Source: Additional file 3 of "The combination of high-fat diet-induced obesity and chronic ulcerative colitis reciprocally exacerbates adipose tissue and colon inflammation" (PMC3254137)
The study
The authors feed male C57BL/6 mice standard chow or a high-fat diet for 8 weeks, with or without two 5-day cycles of 3% dextran sodium sulfate (DSS) in the drinking water to induce chronic colitis, and examine inflammation in the colon and in visceral fat.

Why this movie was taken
It is the control group (standard chow, plain water, no DSS), for comparison with the colitis, high-fat diet and combined groups. It shows the microvasculature of epididymal adipose tissue in a living, anaesthetised mouse, in a single greyscale panel. Rhodamine 6G was injected intravenously to make leukocytes and their contacts with the vessel wall visible by epifluorescence (x20 objective, video camera). The authors count rolling cells (slower than the regular flow, passing a point per minute) and adherent cells (stationary for at least 30 s, per 100 µm of venule). Frame interval, duration and scale are not stated; no clock or scale bar is visible in the frames supplied.

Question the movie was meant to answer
How do leukocytes behave in the fat tissue vessels of a control mouse?

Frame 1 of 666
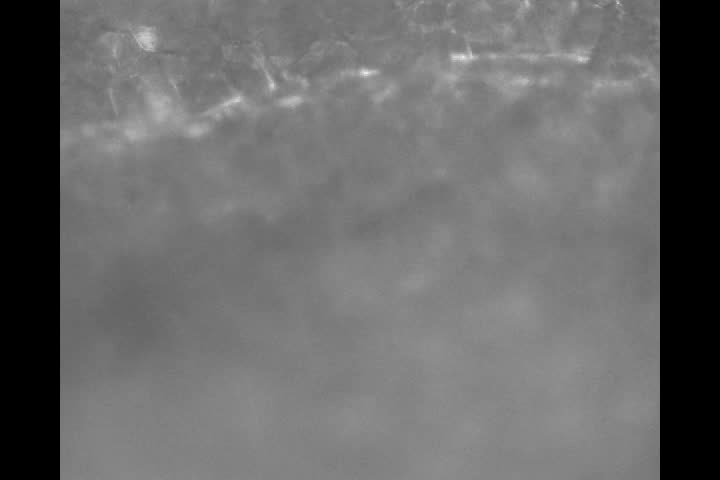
The epididymal fat pad is a tissue of large, lipid-filled adipocytes supplied by a dense capillary network that drains into venules, where most leukocyte traffic with the wall takes place. In venules generally, endothelial selectins such as P-selectin catch passing leukocytes by brief bonds, so the cells roll. Chemokine signals then activate leukocyte integrins, which bind ICAM-1 and VCAM-1 and stop the cell. Resting endothelium shows little of these molecules, so on chow and water I would expect most leukocytes to pass with the blood. Colitis and high-fat feeding are the tests of whether gut or dietary inflammation changes that in visceral fat.

Here the tissue's stromal and microvascular structure is best resolved in one strip, where rhodamine 6G, a cationic dye that accumulates in mitochondria, marks thin branching strands and short bright segments aligned along a boundary. These are probably vessel wall, small vessels or connective tissue around adipocytes; some of the rounder, blurred spots could be leukocytes. The broad region beside the boundary may be a vessel lumen or out-of-focus fat, and no discrete cells stand out in it. One still frame cannot distinguish flowing, rolling and adherent cells, so the control's adhesive state remains open.

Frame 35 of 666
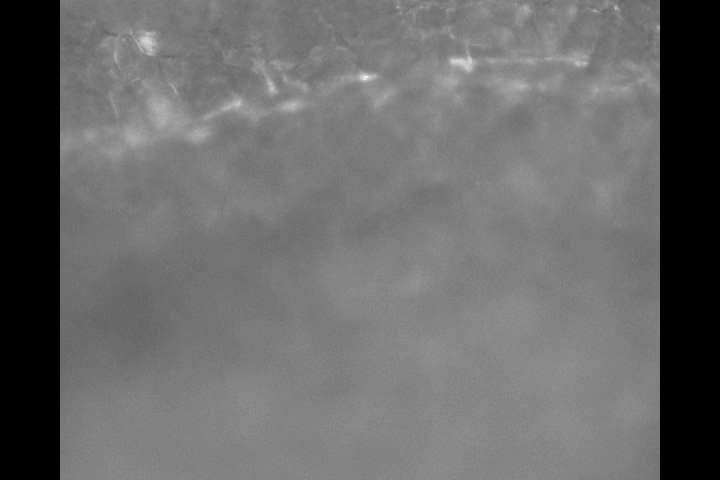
The fat tissue holds its architecture over this interval while a labelled cell, probably a leukocyte, travels a short way along a small vessel at the boundary. The bright segments and rounder spots keep their positions relative to one another as the tissue shifts slightly as a unit, probably with breathing. That fits stained wall or stromal cells; arrested leukocytes would also stay put, but without a frame interval the 30-second adhesion criterion cannot be applied.

At about frames 11–19 a compact spot sits beside the foot of one short strand, and in the next view, 21–25, it has moved to the foot itself, which briefly swells; by 27 it is gone. Similar spots lie a little farther back along the oblique segment in the first views, so the probable direction is from that segment toward the short strand. Two clear positions are enough for direction but not to tell rolling from slow passage through a capillary. The junction where a side branch meets the long straight segment also brightens and bulges by 35, possibly another passing cell.

The broad region beside the boundary keeps its dim mottling in place, which weakens my suggestion that it is a lumen, because flowing blood should not hold such a pattern; out-of-focus fat is more likely.

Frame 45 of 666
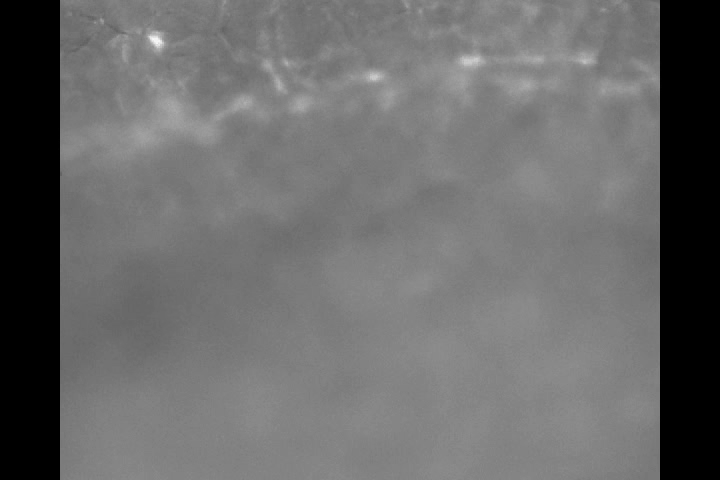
The fat pad moves as a unit, and no leukocyte can be followed rolling or flowing in this interval. Between frames 43 and 45 the bright spots and strands shift together by a similar amount in the same direction, which fits a breath or other body movement rather than cells advancing along a wall. The frames before that repeat one recorded view, so they do not show that the tissue was at rest; throughout this file each view is held for several frames. The tissue also moves in depth: structures along the boundary blur, while a patch deeper in the resolved strip condenses into a compact bright body beside sharper dark lines, perhaps adipocyte borders or small vessels.

That body shifts with its neighbours, so it is probably a stained cell fixed in the tissue or on a wall and brought into focus; a newly arrived leukocyte is less likely but not excluded. The bulge at the junction is seen in only one recorded view and has softened by 45 together with everything around it, so a travelling leukocyte and a change of focus both remain possible.

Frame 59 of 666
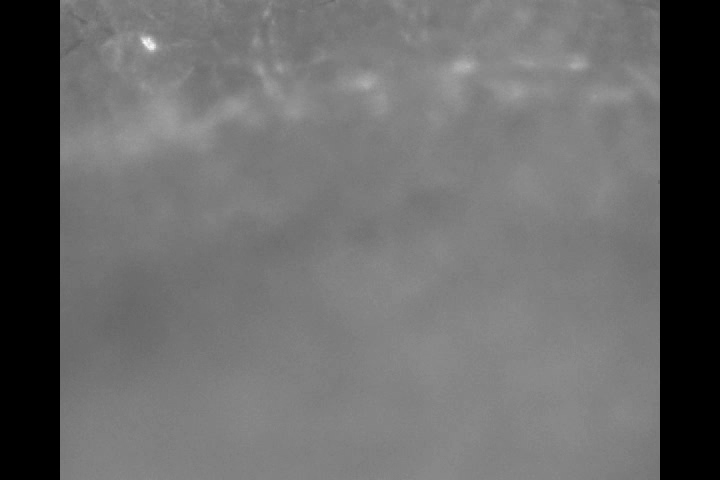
The fat pad swings back and then drops out of focus as one piece, with no leukocyte rolling or flowing independently of it. By frame 51 the compact body, the boundary strands and the long straight segment have moved back together, undoing most of the previous shift, which completes one probable breathing excursion.

The tissue's depth also changes: by 59 strands and spots along the boundary soften while the compact body stays sharp, so it probably lies in a different plane from them. It keeps its place among its neighbours, which supports a cell fixed in the stroma or on a wall. An adherent leukocyte remains possible; at ordinary video rate this interval would last under a second, far short of the 30-second criterion.

Two roughly parallel strands deeper in the resolved strip could be the walls of a small vessel, but no cell can be followed between them. The control's adhesive state is still undecided.

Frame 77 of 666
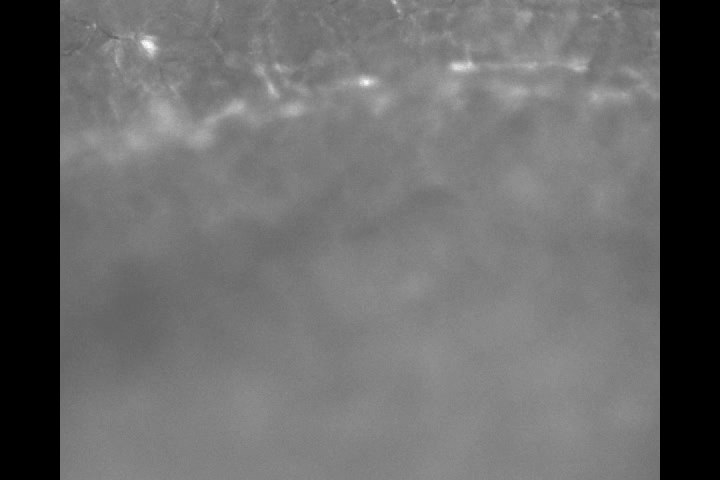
The fat pad moves back through the focal plane while its fixed cells keep their places, and no leukocyte can be followed rolling or flowing. Between one recorded view and the next, at about frame 67, the strands and spots along the boundary all sharpen together, and they stay sharp. With so little sideways shift, this is mainly movement in depth, probably a breath, though refocusing by the operator would look the same.

The compact body does the opposite, broadening and dimming as the boundary sharpens. That strengthens the case that it lies in another plane, fixed in the stroma or on a wall. A boundary spot that condenses into a bright point does so where its blurred form already sat, so it is not a newly arrested leukocyte.

The long straight segment now resolves as a continuous thin strand with brighter ends, perhaps a capillary wall or a connective-tissue fibre. The bulge seen earlier at its junction has not come back with the focus, which makes a labelled cell that passed through somewhat likelier than a focus effect. No cell is followed along the strand, so flow in it is not established, and rolling and adhesion in this control remain unresolved.

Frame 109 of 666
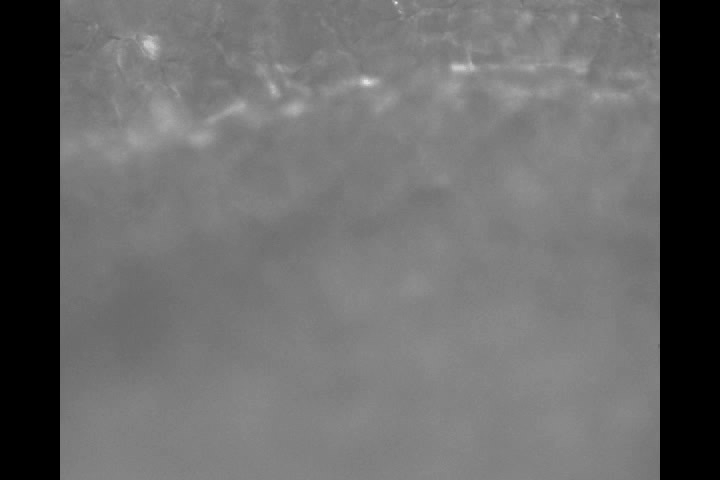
The fat pad is nearly at rest, and its stained cells keep their places, with no leukocyte seen rolling or flowing. The compact body, the boundary spot and the long straight strand drift together by only a very small amount, so this looks like a quiet phase between larger tissue movements, probably between breaths.

Early in the interval a slight depth change makes fine strands at the far side of the resolved strip clearer, while the compact body and the far end of the long strand look softer. These structures then change little, which fits stained wall or stromal cells seen at a new focus rather than leukocytes arriving or leaving.

The lack of rolling here says little about the control's endothelium, because no venule with an identifiable lumen and blood flow is in focus. Without one, few leukocyte contacts cannot be told apart from contacts that are out of view, and at ordinary video rate this stillness would last only about a second.

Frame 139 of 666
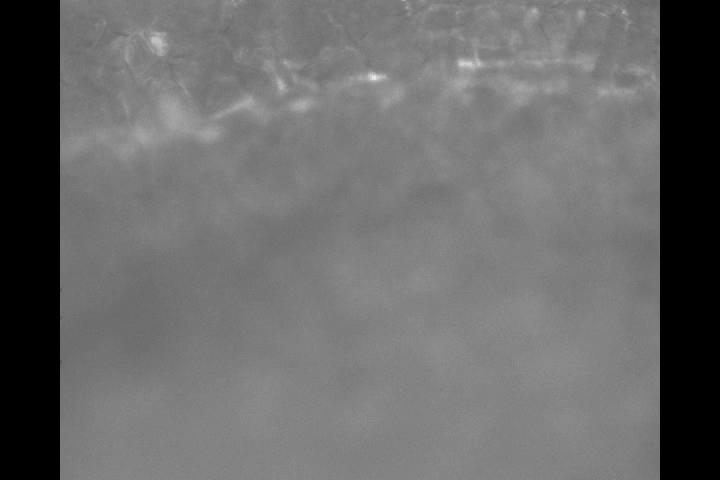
The fat pad makes only small movements for most of this interval, then a larger excursion at its end. The compact body, boundary spot and long straight strand keep close to the same place, then by 139 shift together in the same direction by similar amounts. This fits the start of another breath or body movement, and their constant spacing again supports cells and fibres fixed in the tissue. No leukocyte can be followed rolling along them.

In the broad region beside the boundary, diffuse bright patches appear and vanish between one recorded view and the next. One stands out at about 115–121, two others at 123–127, and another two at 129–137, each in a new place while the sharper structures have hardly changed. They are faint but well clear of the noise, so they are probably out-of-focus labelled leukocytes passing through deeper vessels. I cannot link one to the next, so they give neither speed nor direction.

My earlier claim that this region's mottling stays in place, arguing against a lumen, was therefore too firm: fat crossed by small vessels is plausible, and a blurred larger vessel is not excluded.

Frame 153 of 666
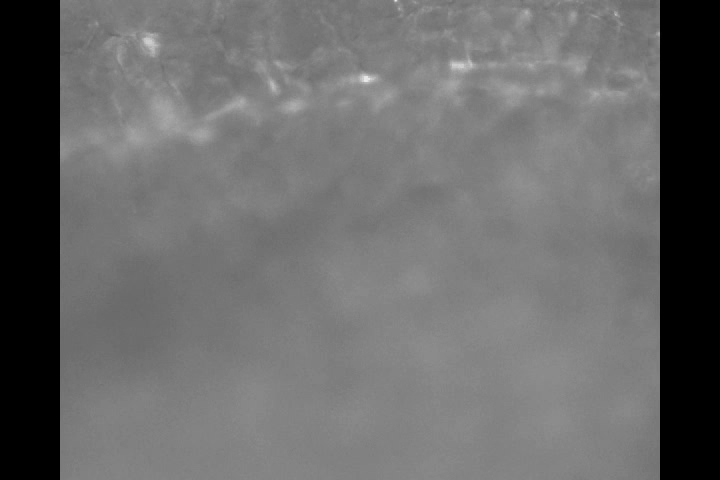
The fat pad stays displaced for two recorded views and then swings back as one piece near the end. The compact body, the boundary spot and the long straight strand all shift the same way by nearly equal amounts, with their spacing unchanged, so the end of the same probable breathing excursion is likelier than cells advancing along a wall.

A small elongated patch stands out beside the boundary at 153, between its oval spot and its bright point. A fainter one sat close by at 139 and was missing in the view between. A labelled leukocyte passing through a small vessel could look like this, and a second use of the same place would fit a vessel there, but so could stained stroma tilting into focus, because both views coincide with tissue movement. Neither gives a path or speed.

In the broad region, the larger pale patches persist with little change. One blurred spot brightens there in a single view, 145–151, perhaps another labelled cell out of focus. Rolling and adhesion in this control are still unmeasurable.

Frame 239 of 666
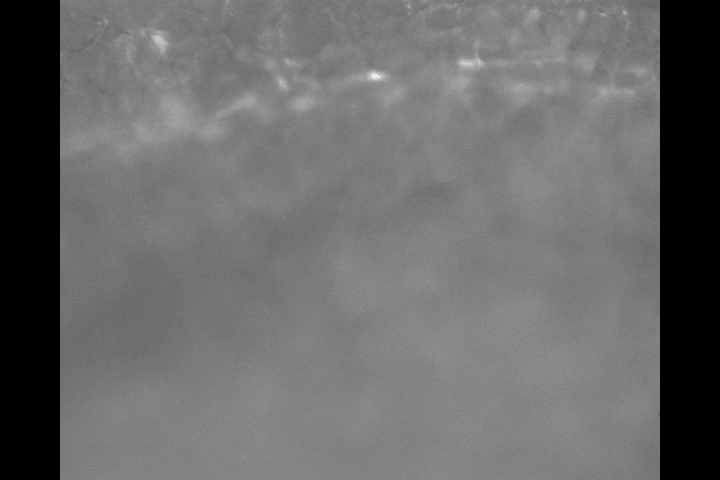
A labelled cell, probably a leukocyte, travels along a small boundary vessel while the fat pad rocks back and forth as one piece with the probable breathing. The compact body, bright point and long strand shift together, return and shift again, so they remain fixed in the tissue, whereas one spot changes place among them. It sits near the lower end of the oblique segment at 193–197, has advanced along that segment at 199–205 and again, more faintly, at 207–215, crosses the gap beyond it at 217–219 and reaches the foot of the short strand at 221–225, which briefly lengthens. By 227 it is gone.

The five positions lie on one path, and the cell covers it at a nearly steady pace, in the same direction as the cell I saw reach this foot earlier. That points to a vessel running between the oblique segment and the short strand. The pace alone does not say whether the cell rolls: rolling means moving more slowly than the red cells in the same vessel (PMC7700516), and no red-cell or plasma flow is visible here. A leukocyte squeezing slowly through a capillary would look the same.

The faint elongated patch between the oval spot and the bright point is gone by the next recorded view and stays absent when the tissue returns to almost the same position, so a passing cell is likelier there too. Adhesion remains unmeasured.

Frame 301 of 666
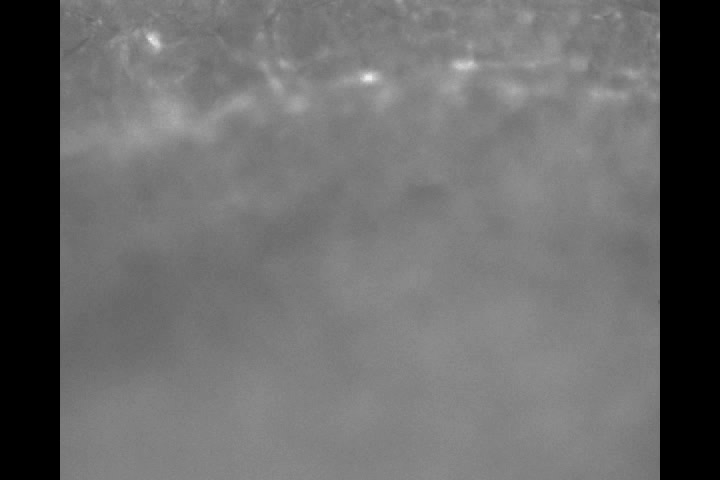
The fat pad keeps rocking on what is probably the breathing movement, and its stained cells hold their places, with no leukocyte seen travelling along the boundary. The compact body, the bright boundary point and the long strand shift sideways together, return close to their starting position and shift again, with their spacing unchanged.

By the end, fine strands deep in the resolved strip and the short side branch on the long strand have softened while the compact body is tighter. This again fits a change in depth, with the body in a different plane. The oval spot briefly looks longer and then rounder without leaving its place, so a focus change explains it better than a cell passing.

The vessel between the oblique segment and the short strand shows no further traveller, so labelled cells seem to use it only now and then, although its softer focus would also hide them. In the broad region a few blurred spots brighten for one recorded view, at about 261–267, probably labelled cells in vessels out of focus. The fixed bright spots could still be adherent cells, but if the clip runs at ordinary video rate, all 666 frames would fall short of the 30-second criterion.

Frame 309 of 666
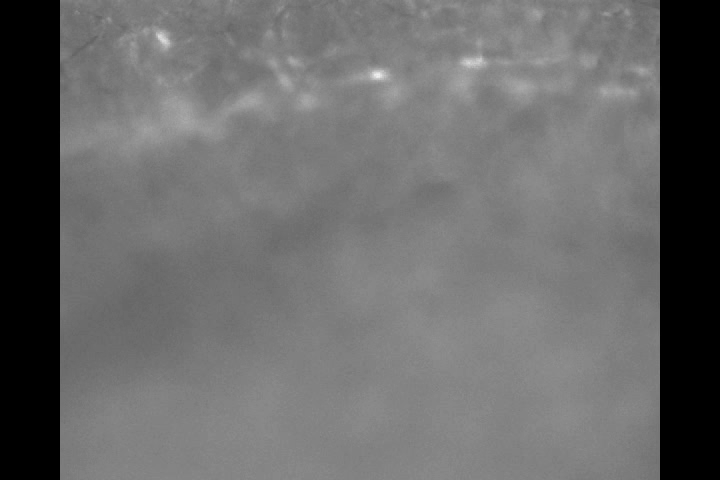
The fat pad makes another excursion as one piece, most likely with a breath, and no leukocyte rolls or flows independently of it. Between two recorded views, by frame 309, the compact body, oval spot, bright point and long strand all shift the same way by similar amounts, with no sign of a cell advancing along a wall.

The tissue also moves in depth: the short side branch on the long strand and the fine dark lines deep in the resolved strip, which had softened by the last note, become clearer again. Their reappearance supports fixed structures passing in and out of focus.

In the broad region, a dim dark patch travels with the boundary structures by about the same distance. It is therefore probably anchored in the tissue, perhaps part of an adipocyte or a blurred vessel, and not something carried by blood. Leukocyte rolling and adhesion in this control remain unmeasured.

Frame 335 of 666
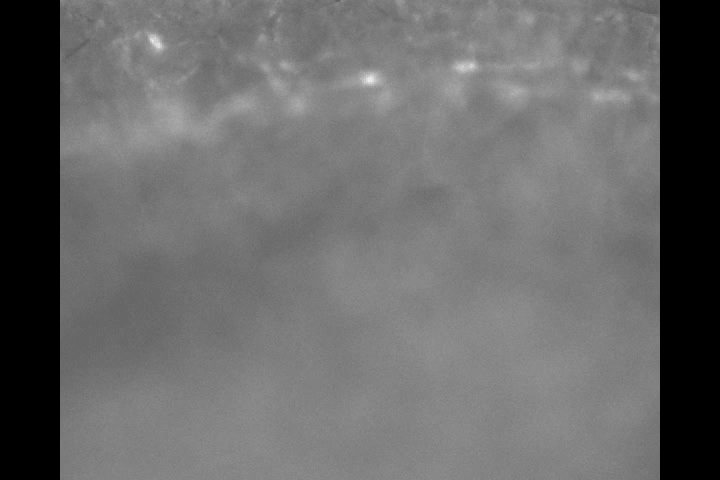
The fat pad stays displaced at first and then swings back as one piece in two steps, probably the second half of a breath, and no leukocyte rolls or flows independently of it. The tissue changes little between the two recorded views up to frame 323. The compact body, the brightest boundary spot and the long strand then move back together by 325 and slightly farther the same way by 335, with their spacing unchanged.

The plane of focus also changes. By the end the short side branch on the long strand has faded and the brightest boundary spot looks rounder, without leaving its place among its neighbours; an arriving or detaching leukocyte is not needed to explain this.

The dim dark patch again travels with the boundary, which strengthens the case that it is anchored in the tissue. At the end a very faint, thin line appears near it, possibly an adipocyte border or capillary nearing focus, but it is close to the noise and seen only once. No venular flow is resolved, so rolling and adhesion in this control stay unmeasured.

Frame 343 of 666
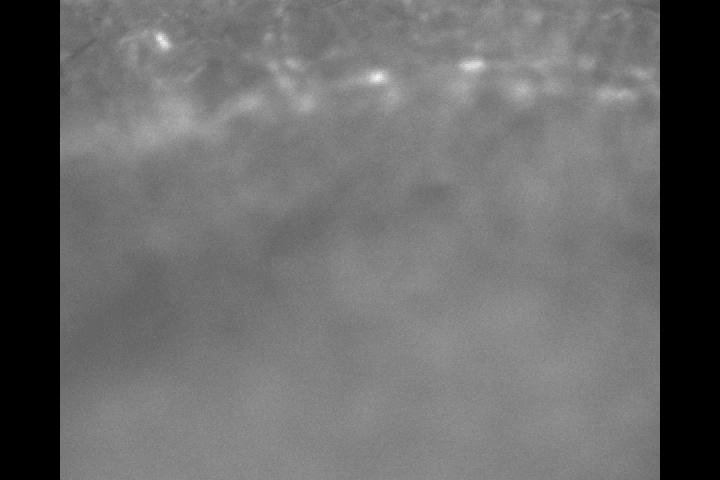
The fat pad moves again as one piece, probably with the breathing cycle, and no leukocyte rolls or flows independently of it. By frame 343 the compact body, the brightest boundary spot and the bright end of the long strand have all shifted the same way by nearly equal amounts, so their spacing still marks them as fixed in the stroma or on a wall.

A small depth change accompanies the shift. A curved strand beside the compact body becomes clearer, the long strand softens, and a blurred pale spot below it becomes rounder without leaving its neighbours. Stained tissue crossing the focal plane explains this better than a leukocyte arriving.

The very faint line near the dim dark patch is hard to make out after the shift. Its earlier persistence is only the same recorded view repeated, so it may still be noise. It carries no visible cell, and rolling and adhesion in this control remain unmeasured.

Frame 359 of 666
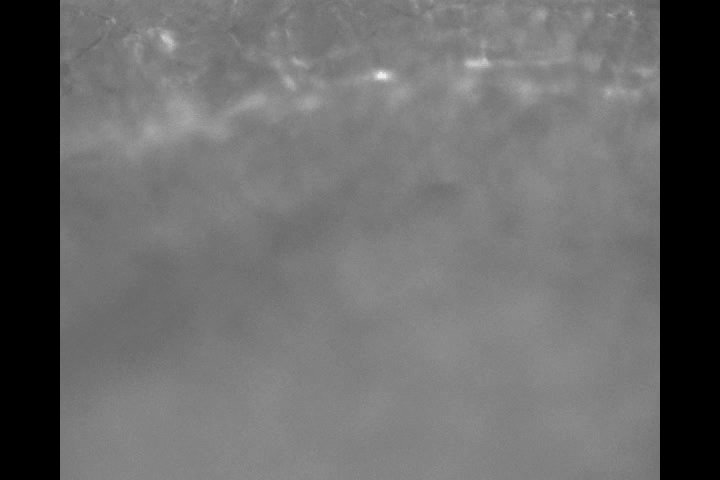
The fat pad swings back and then forward past its starting position, all as one piece. This continues the rocking, probably respiratory, and no leukocyte rolls or flows independently of it. The compact body, brightest boundary spot and long strand have moved back together by about frame 349 and by 359 have shifted forward together with their spacing nearly unchanged, to the farthest point of any excursion so far.

The depth also changes. The short side branch and long strand begin to clear with the backward swing and are sharpest at 359, along with fine strands deeper in the resolved strip, while the compact body broadens and dims. This repeats the opposing focus seen earlier, so the body again appears to lie in a different plane.

A faint brighter stretch along the long strand keeps about the same distance from its bright end throughout. That fits stained wall or fibre better than a leukocyte carried in capillary blood, though a lodged cell is possible. With no flowing venule in focus, rolling and adhesion in this control remain unmeasured.

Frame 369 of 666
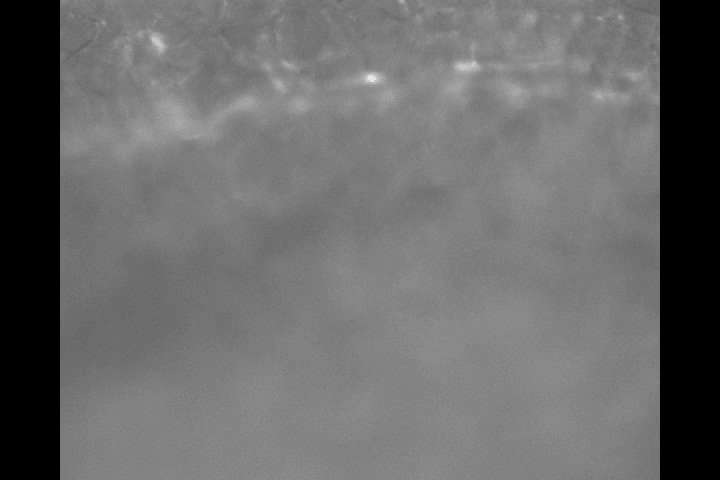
The fat pad swings back as one piece from its farthest displacement, continuing the probable breathing motion, and no leukocyte rolls or flows independently of it. By frame 369 the compact body, the brightest boundary spot and the bright end of the long strand have moved the same way by nearly equal amounts, in the largest single step so far, and the dim dark patch goes with them. The patch is therefore still best read as anchored in the tissue.

A slight depth change probably accompanies the shift: the brightest boundary spot becomes rounder, and a short, thin bright line appears at the edge of the blurred boundary tissue below the compact body. The line is seen only once and only after the tissue moves, so a fibre or vessel wall coming into focus is likelier than a passing leukocyte. The control's rolling and adhesion remain unmeasured.

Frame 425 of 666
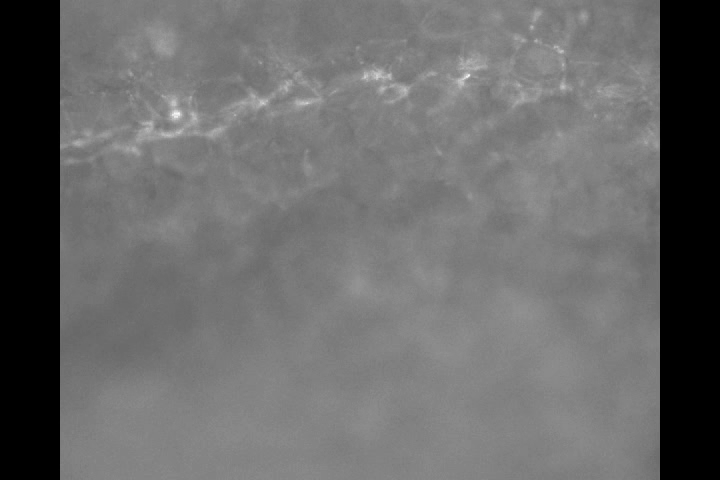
The focal plane moves steadily into a different layer of the fat pad, revealing stained stroma around what are probably adipocytes; no leukocyte can be followed rolling or flowing. The change is gradual to frame 406, then faster, and it does not reverse. That fits refocusing by the operator better than another breath, though slow tissue drift is possible. Sideways movement is small once the faster change begins until the last view, at 425, when the whole layer shifts by about as much as in the earlier breaths.

The blurred boundary resolves into a nearly continuous network of fine strands, probably small vessels and connective tissue, while the compact body fades to a diffuse patch, confirming that it lies in another plane. A round bright body on the boundary condenses from haze already present there, so it need not be a newly arrived leukocyte. Beads outlining a rounded cell could be stained capillary-wall cells or lodged leukocytes.

Faint rounded outlines now emerge in the broad region next to the boundary, so at least that part is more likely fat than the vessel lumen I had left open. A spot stands out there at about 415–423 and is gone at 425, possibly a labelled cell in a small vessel between those adipocytes. Still, no flowing venule is identifiable, and rolling and adhesion remain unmeasured.

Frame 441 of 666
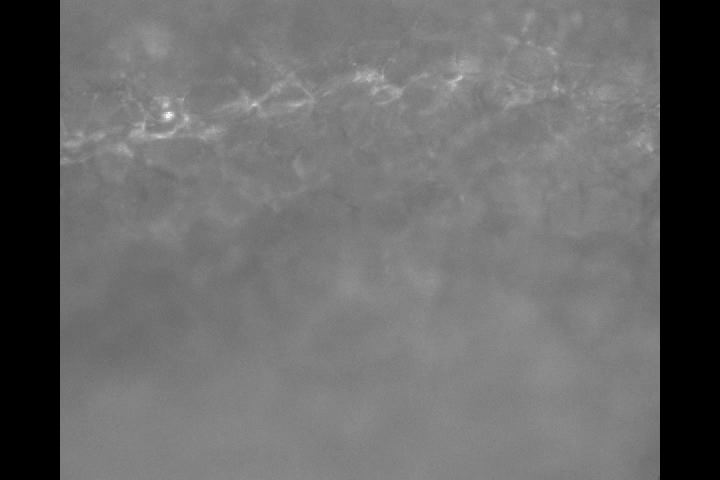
The fat pad shifts as one piece and then changes depth slightly, and no leukocyte can be followed rolling or flowing independently of it. By frame 433 the round bright body, the strand junctions and the beads outlining the rounded, probable adipocyte have moved back the same way by similar amounts. This completes the sideways excursion seen at 425 and fits breathing acting on the newly focused layer.

By 441 the plane has changed unevenly. A smaller spot beside the round body and the crossing strands farther along the boundary become crisper, while the beads soften and one stretch of continuous strand breaks into fine texture. The spot was already there as haze, so it is not a new arrival.

The beads keep their spacing around the cell, with none advancing or detaching, which favours stained wall or stromal cells, though lodged leukocytes remain possible. No flowing venule is identifiable, so rolling and adhesion remain unmeasured.

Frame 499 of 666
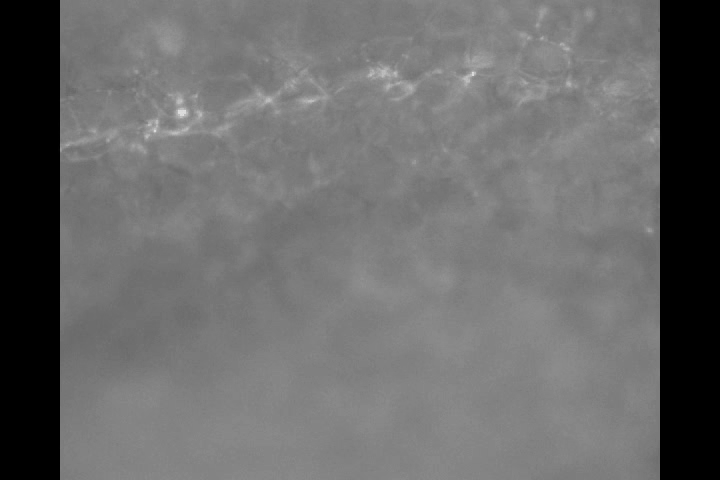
Labelled cells, probably leukocytes, begin to show along the boundary strand while the fat pad stays nearly still through frame 489 and then shifts as one piece by 499, probably with another breath. The round body, strand junction and beaded outline of the probable adipocyte move together by similar amounts. The beads are also crisper, with their spacing kept, so they remain best read as stained wall or stromal cells, though lodged leukocytes are not excluded.

Other small bright features do not follow this motion. A bead lies on the strand to the outer side of the round body in the view from 491, and at 499 sharp specks crowd the strand right beside the body. If they are the same cell or cells, they have moved toward the body. Earlier, faint specks below the strand junction at 470 are gone by 480, while the tissue has barely moved.

At 499 a compact spot also stands out well away from the boundary, where the same tissue showed no obvious spot at 441. A labelled leukocyte in a small vessel could explain it, but it arrives with a tissue shift that could have brought it into focus. Rolling and adhesion remain unmeasured.

